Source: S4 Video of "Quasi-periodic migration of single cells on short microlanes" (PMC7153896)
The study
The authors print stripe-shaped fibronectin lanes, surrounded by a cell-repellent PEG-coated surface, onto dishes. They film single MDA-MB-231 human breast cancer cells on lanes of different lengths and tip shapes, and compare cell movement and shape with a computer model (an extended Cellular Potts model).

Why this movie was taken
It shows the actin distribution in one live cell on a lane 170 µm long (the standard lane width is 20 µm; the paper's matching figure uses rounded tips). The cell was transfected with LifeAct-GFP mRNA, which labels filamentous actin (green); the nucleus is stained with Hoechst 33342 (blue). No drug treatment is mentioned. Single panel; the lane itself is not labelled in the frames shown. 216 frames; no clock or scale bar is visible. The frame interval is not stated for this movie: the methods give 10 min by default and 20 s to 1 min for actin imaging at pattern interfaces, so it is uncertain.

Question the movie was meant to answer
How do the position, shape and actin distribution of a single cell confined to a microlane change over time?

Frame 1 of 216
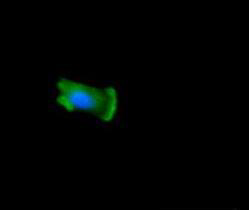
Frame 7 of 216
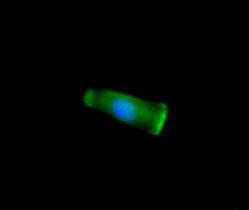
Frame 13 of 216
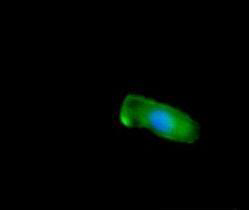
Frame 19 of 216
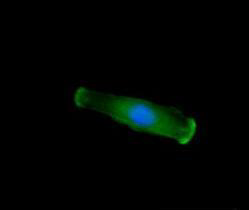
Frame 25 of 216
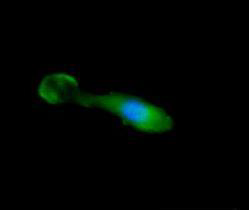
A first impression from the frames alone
F-actin polarity drifts from front-dominated to rear-dominated while shuttling continues. Seen: early fronts carry a thick, continuous LifeAct band that is among the brightest structures in the cell (frames 1, 7, 37), and most trailing ends have no dominant knob. From about frame 130, and clearly after 173, fronts show only a thin or ragged rim (167, 179, 209, 216), while the brightest structure is usually a compact knob at the rear (173, 185, 197, 209, 216). The cell still crosses the lane. Inference: propulsion may shift from strong lamellipodial assembly toward contraction of a myosin-rich, uropod-like rear within one cell, without a drug. Such a slow mode change would not be captured by a model with fixed parameters. Probe load, phototoxicity or ageing of the fibronectin coat are alternatives.

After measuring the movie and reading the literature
Crawling cell's actin shifts from front to rear
In one filmed breast cancer cell shuttling along a lane, the brightest actin lay at the front in 6 of the first 7 runs but never clearly in the last 9, although the front edge still advanced before the tail was pulled in; the cause is untested.

What is untested comes first: these files contain one long LifeAct cell, with no myosin, force or volume marker and no low-light control, so neither mechanism nor cause can be decided.

A crawling cell usually pushes with an actin-rich front and draws in its rear. The first reader saw the brightest actin move from front to rear over the movie and suggested that propulsion had changed from pushing to rear contraction. The first part holds for this cell; the second is not supported.

I tracked the nucleus along the lane and compared LifeAct at the two ends in 16 directed runs. The front was brighter in 6 of 7 runs before frame 79, and in none of 9 from frame 86, though two of those were ties. The log ratio falls with time (rho -0.71), equally in both travel directions, and in 60 of 60 settings. Broad front bands go from 14/64 to 0/59 moving frames and compact rear knobs from 8/64 to 27/59. The change follows a two-ended stall near frames 78-94, not frame 130. It is not smooth: front bands recover at 110-142, the rear step does not grow further, rim contrast is unchanged, bright rears also occur early, and most late frames lack a knob by my detector. A circular-shift test gives p=0.06.

Edge movement argues against a new engine. The front edge reaches half-travel before the rear in 14 of 15 informative runs, including 4 of 4 late ones, and the rear cap peaks at or after rear half-travel in 9 of 9 runs from frame 86. Against this, knobs are present at tail release in places, the rear moves slightly before the nucleus in 3 of 15 runs, lags are ambiguous in a periodic motion, and clipping blurs peak times. A contractile contribution remains possible.

The knob is narrower than the nuclear region yet brighter, so thickness alone is unlikely. Neither total LifeAct (rho -0.13) nor cell area (-0.04) predicts the ratio; cumulative probe or light effects remain open, and LifeAct is known to alter actin and migration.

The paper plots this cell in Fig 5d but discusses oscillation and quenching at the tip, not this drift. S5 and S6 are 20 min close-ups; S1 and S3 are phase contrast. The nearest known work describes spontaneous state changes of this cell line on fibronectin lanes, defined by motion rather than actin. What is left as new is an actin-level change in one cell.

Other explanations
1. Switch to rear-contraction propulsion (first reader's idea), ~15%. For: rear clump, knob at tail release in at least two runs, rear before nucleus in 1 of 4 late runs. Against: the front edge leads the rear in 4 of 4 late runs; rear cap peaks at or after rear half-travel in 9 of 9. Peak speed is 4.6-15.2 px/frame early, 4.4-8.6 mid, 8.4-10.4 late, so it dips and recovers rather than marking a new mode. No myosin or force data.
2. LifeAct load, phototoxicity or ageing as the cause of the shift, ~45% (overlaps the best reading, which does not name a cause). For: LifeAct alters actin dynamics and migration with dose (PMC6397297); long imaging. Against a simple dose effect: total green does not predict front/rear (rho -0.13, p=0.64; after frame 40 +0.25, p=0.43), time does. Cumulative effects are open.
3. Thickness or volume only, ~15%. For: widefield, no volume marker. Against: knob narrower and brighter than the perinuclear region; area does not predict front/rear (rho -0.04).
4. Ageing of the fibronectin coat or reduced spreading, ~10%. For: area falls from ~4400 to ~2560 px. Against: the earliest runs were just as small (2038-2518 px) and mostly front-bright.
5. Display or tracking artefact, <5%: both directions and all 60 settings agree.
6. Chance wandering in one autocorrelated series, ~10-15%: p=0.0625 by circular shift; only more cells can decide.

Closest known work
Nearest opened: PMC11062138 (passages), review of 1D migration. Same: MDA-MB-231 cells on fibronectin lanes spontaneously switch between moving and spread, steady and oscillating states; front and rear are only weakly coupled. Differs: states are defined from edges and nucleus, not actin. Left as new: a front-to-rear change of LifeAct distribution in one cell across repeated crossings, n=1.
PMC7153896 (source, opened): the same cell plotted, drift not described.
PMC6397297 (opened, passages): LifeAct alters actin dynamics and migration with dose in other cell types; no front/rear drift in the passages read.
PMC10449835 (opened, passages): keratocytes switch reversibly between fast and slow modes with a changed lamellipodium; other cell type, front structure only.
PMC5863766 (abstract opening only): front-driven versus rear-driven initiation told apart by edge displacement; cue-induced.
PMC6863396 (abstract opening only): RhoA-ROCK rear retraction guided by matrix; not a drift within one cell.
PMC11802916 (abstract opening only): lamellar front and cortical rear actin coexist in Drosophila macrophages.

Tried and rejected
- Left/right illumination or tilt: rejected, both directions give rho -0.76.
- Cap size, threshold, statistic, centre-of-lane frames: the trend stays negative in 60 of 60, p>0.05 in 2.
- Expression dose and spread area: neither predicts front/rear (rho -0.13, -0.04).
- Blue bleed-through in the knob: blue ~0 at four late knobs.
- Loss of the front rim itself: rejected, rim contrast has no trend.
- 'Persistent' or 'usual' rear knob: withdrawn, 27 of 59 late moving frames.
- Front-cap peak times in a check include the previous phase and were not used.
- Repeat in other movies and mechanism tests: not possible here.

